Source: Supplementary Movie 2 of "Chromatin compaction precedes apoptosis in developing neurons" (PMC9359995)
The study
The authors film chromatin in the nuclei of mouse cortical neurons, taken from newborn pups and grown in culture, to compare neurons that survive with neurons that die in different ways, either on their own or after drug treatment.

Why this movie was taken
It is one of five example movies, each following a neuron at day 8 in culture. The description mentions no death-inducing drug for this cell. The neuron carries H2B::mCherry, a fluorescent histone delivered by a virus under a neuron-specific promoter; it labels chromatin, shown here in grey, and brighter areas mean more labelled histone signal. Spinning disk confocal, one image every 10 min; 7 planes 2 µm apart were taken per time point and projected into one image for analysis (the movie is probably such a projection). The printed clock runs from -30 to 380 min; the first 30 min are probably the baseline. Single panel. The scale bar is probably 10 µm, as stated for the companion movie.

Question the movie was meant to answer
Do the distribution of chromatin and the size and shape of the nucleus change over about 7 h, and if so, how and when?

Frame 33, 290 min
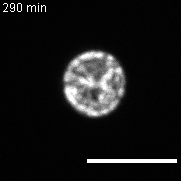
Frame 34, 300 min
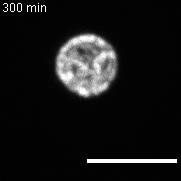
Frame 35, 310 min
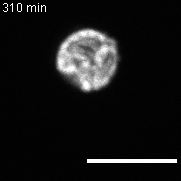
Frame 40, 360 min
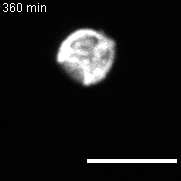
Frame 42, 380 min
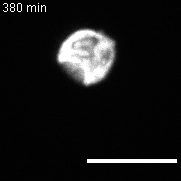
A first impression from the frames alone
The chromatin-poor sector opens on the flank that had been flattened hours earlier, and its edge is again nearly straight. Seen: from about 70 to 230 min this flank becomes progressively flat, and dense chromatin lines it by 210-270 min. After the nucleus briefly becomes circular (280-300 min), strong H2B signal withdraws from the same side at 310 min. It leaves a graded haze ending near a straight line of similar orientation, which persists to 380 min. The dense flank clump forms one border of the sector. Inference: an early mechanical or lamina weakness, or a persistent unlabelled neighbour (neurite, glial process, vacuole) pressing there, may predetermine where chromatin detaches. The notes treat the flattening and the sector as separate events. The match is from one cell, and tilt at 290-300 min could make it a coincidence.

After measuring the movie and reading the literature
Dying nucleus empties on its earlier flattened side
In one spontaneously dying mouse neuron (1 of 1 cell where this could be followed), strong chromatin signal disappears from the same side of the nucleus that had flattened hours earlier, but one cell cannot show that this is more than coincidence.

First, what is missing. Whether early flattening decides where chromatin later withdraws needs many cells, 3D tracking and an envelope marker. None is available. The match is seen in 1 of 1 testable cell, 0 of 4 other movies repeat it, and the one partly comparable movie speaks against it.

What is seen is sound. A neuron dying without added drug shrinks its nucleus over hours. Its lower-left flank becomes the flattest part of the outline at frames 16-26, facing 233-239°, at three thresholds. The nucleus rounds up, and at frame 33 that flank is ordinary. From frame 35 outer-shell signal there falls to 0.5-0.6 of the all-round median and stays low for eight frames, behind a straight edge facing 227-232°. Just before collapse the same angular window was enriched, 1.33-1.44, though flow places part of that bright clump on the sector's border. Total signal stayed level, with saturation rising.

Is it the same piece of rim? Consecutive frames show at most 2° of in-plane rotation, and imposed rotations were recovered. Optic flow carries the flattened stretch into the sector, with error up to 6°. Against this, skip-frame estimates reach -18°, correlation is lowest at the 20 px jump at 300 min, and tilt cannot be excluded.

Evidence against cause: just before collapse two other flanks were more concave and did not open. The survivor kept a flat flank throughout. In movie 3 the poorest rim was not on the flat side; in movie 5 a faint late minimum lay 22-36° from the earlier flat side. Movie 4 turned too much to test. With three candidate flanks, a chance match within 10° is about one in six, more after selection (inference). A stationary neighbour is unlikely because the flank edge moves about 30 px away, after image alignment; something travelling with the soma remains possible. Lamina weakness is unmeasured, and published work finds lamin-B kept on flat sides.

The paper pictures the cell. Fig. 1b shows both flank and notch, unmarked; the text read gives no link. The nearest paper opened, PMC7184752, already describes envelope-chromatin detachment in apoptosis. Eight literature searches found no report that early flattening predicts the site, which is limited evidence of absence.

Verdict: a real alignment in one cell, close to coincidence in weight. It is worth an angular count in the authors' own stacks, and no more is claimed.

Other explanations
1. Coincidence, about 40%. One angle within ±10° of one flank has chance about 6%; allowing three flat or concave flanks, about 17%; noticing it afterwards raises this further. For: one cell, no repeat, movie 3 against. Against: tracked rim points also match. 
2. Tilt or out-of-plane rotation bringing another envelope region to this side, about 10%. For: 10 min steps, a jump of about 20 px from frame 33 to 34 where correlation is lowest, skip pairs of -14 and -18°, planes 2 µm apart. Against: internal landmarks persist, consecutive-frame estimates are near zero. 
3. Stationary external neighbour, about 5%. Frames were aligned before cropping; the edge along 230° lies 32-37 px from image centre in frames 23-31, then 29, 24, 13, 6, 3 and 0 px at frames 32, 33, 34, 35, 36/38 and 42, so it leaves the site by about 30 px. A structure moving with the soma is not excluded; unlabelled objects would be invisible. 
4. Display or saturation artefact, under 1%: the drop persists for eight frames and saturation acts the other way.

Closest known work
Nearest: PMC7184752 (opened, passages): reviews detachment of the envelope from chromatin in apoptosis, lamin cleavage, actomyosin tearing, and local Bax-dependent protein-filled bubbles. Same: local chromatin-envelope separation. Left as new: only the coincidence of an earlier flattened flank with the later chromatin-poor sector, in one cell. 
PMC9359995 (source, opened in part): pictures the same cell; no link between the two sites in passages read. 
PMC8508646 (opened, passages): review; forces deform the apoptotic nucleus before fragmentation, bubbles form in lamin-depleted regions; no flank-to-site test. 
PMC8928808 (opened, passages): lamin-B diluted at high curvature, kept on flat sides; speaks against a flat flank being weak. 
PMC10338514 (opened, passages): inward nuclear deformation with chromatin condensation, in prophase rather than death. 
PMC7501853 (search abstract only): Bax-dependent nesprin redistribution in apoptosis.

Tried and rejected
In-plane rotation: none above a few degrees on consecutive frames, with synthetic rotations as positive control, but skip pairs gave -14 and -18°. Stationary neighbour: the nucleus leaves the place before the sector opens. Averaged background for an object: nothing seen, though only fluorescent structures could show. Repeats: movie 4 untestable; movie 3 not on the flat flank, movie 5 offset 22-36° and faint. 'Densest rim becomes the gap': not kept as a claim, because flow places part of the clump on the sector's border. The reader's start at about 70 min is slightly early: frame 11 is ordinary there. Chance values are simple geometry, not a fitted null.

